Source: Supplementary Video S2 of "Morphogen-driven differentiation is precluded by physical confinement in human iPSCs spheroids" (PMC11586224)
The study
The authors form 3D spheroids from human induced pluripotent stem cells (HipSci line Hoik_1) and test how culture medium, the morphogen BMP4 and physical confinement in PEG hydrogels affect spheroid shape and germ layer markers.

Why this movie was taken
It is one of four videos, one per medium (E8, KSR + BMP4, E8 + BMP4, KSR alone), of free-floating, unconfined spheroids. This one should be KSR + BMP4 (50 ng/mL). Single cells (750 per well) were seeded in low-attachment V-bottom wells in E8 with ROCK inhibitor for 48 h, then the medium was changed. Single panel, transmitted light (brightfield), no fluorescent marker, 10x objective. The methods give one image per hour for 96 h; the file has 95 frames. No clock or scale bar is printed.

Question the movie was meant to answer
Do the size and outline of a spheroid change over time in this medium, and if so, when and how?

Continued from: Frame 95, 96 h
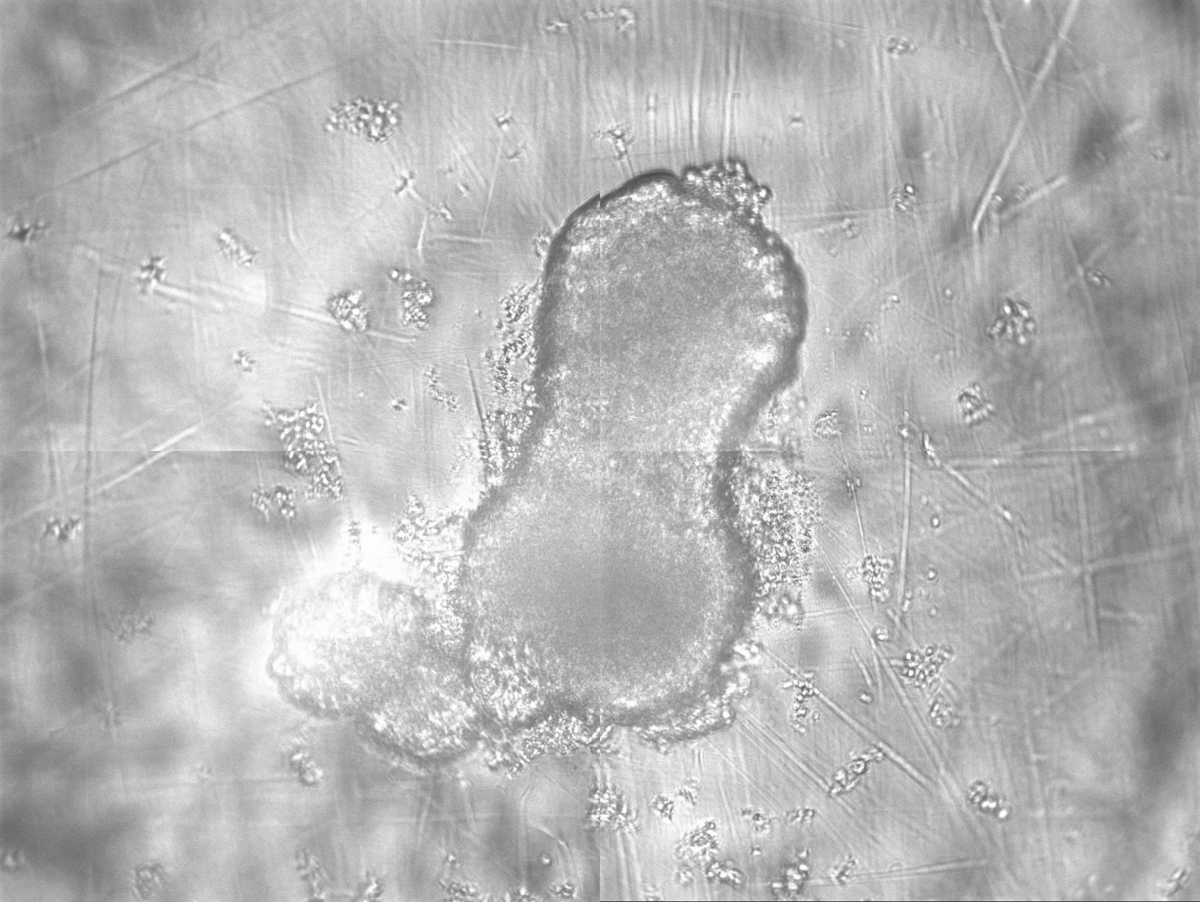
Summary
Human iPSCs in a free-floating spheroid balance adhesion and cortical tension, which round the tissue, against proliferation and local differences in cohesion, which can deform it. Here the cells began as a dense, nearly round ball with one shoulder whose margin stayed weakly rimmed. A lobe emerged there by 12-14 h and formed a necked knob by 33 h, before the compact rim advanced across its base. An opposite corner sharpened into a beak by 37-39 h and a necked bud by 65 h, then alternated between pointed and rounded forms. The main body turned oval from about 20 h, gained a clear waist from about 68 h, and ended elongated and two-lobed with a lumpy bud still joined to it. Its silhouette grew steadily, by about 40% at 33 h, to double at 65 h and about 2.3-fold by 80 h, then stopped enlarging. Its length roughly doubled by the end. Proliferation is the probable source, with flattening possibly contributing. Cohesion and tension were probably uneven, but neither was measured.

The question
Yes: the spheroid enlarges and loses its round outline. The 0 h frame shows a near-circle with a shoulder; 33 h, a larger oval with a knob; 65 h, a longer oval with a bud; 84 and 96 h, a waisted, elongated body. Outline change begins by 10-14 h and is strongest after about 56 h. After 20 h the body mainly adds length: its length-to-width ratio rises from 1.1 to about 2.1, and at the end the upper lobe is about as wide as the starting ball and the lower one some 15% wider. After 84 h the body is static in area while the bud's silhouette roughly doubles, bringing the whole to nearly three times its starting area. Part of that late step is the bud turning into view, since it is too abrupt for division.

The other three videos carry no labels, so their media are inferred from order. The presumed E8 spheroid grows about sixfold in area and ends round. The presumed E8 + BMP4 spheroid roughly doubles in area and ends round. The presumed KSR-alone spheroid grows about 2.7-fold, becomes pear-shaped (ratio about 1.3) and carries a rounded bud from about 60 h. Loss of the ball shape therefore tracks KSR, and BMP4 is neither necessary nor sufficient for it, though it may strengthen or advance it in KSR. With one spheroid per medium and an irregular start here, replicates are needed. Rolling and overlap limit exact timing and volume estimates.

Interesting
First, the body lengthens without a matching gain in width. This could reflect axial patterning or simple bulging and folding. In mouse gastruloids, elongation accompanies a T-expressing pole and is rare without WNT activation, though hypoxia can trigger it (PMC9578691), and BMP4 can induce BRACHYURY and CDX2 in human cells (PMC3567433). I am confident of the elongation but not its cause. Staining for TBXT, SOX2 and CDX2 along the axis in KSR with and without BMP4, with 3D imaging, would test it.

Second, the bud keeps a coarser texture and weaker rim than the body, and the bud in the presumed KSR-alone video is likewise set off from its body in texture. This suggests a less cohesive or differently fated tissue. My confidence is low to moderate, because the bud here lies in a brightly lit region and sometimes tilts. E-cadherin, phospho-myosin and phospho-SMAD1/5 imaging in light-sheet would compare the two tissues.

Third, the bud swings and changes outline within hours, and the upper lobe tilts about eight degrees within one hour near the end. A flexible neck is likely; whether the force comes from contractility, contact with the plastic or fluid movement is unknown. Minute-scale imaging with an actin reporter, with and without acute myosin inhibition and on a non-adhesive agarose floor, would separate these.

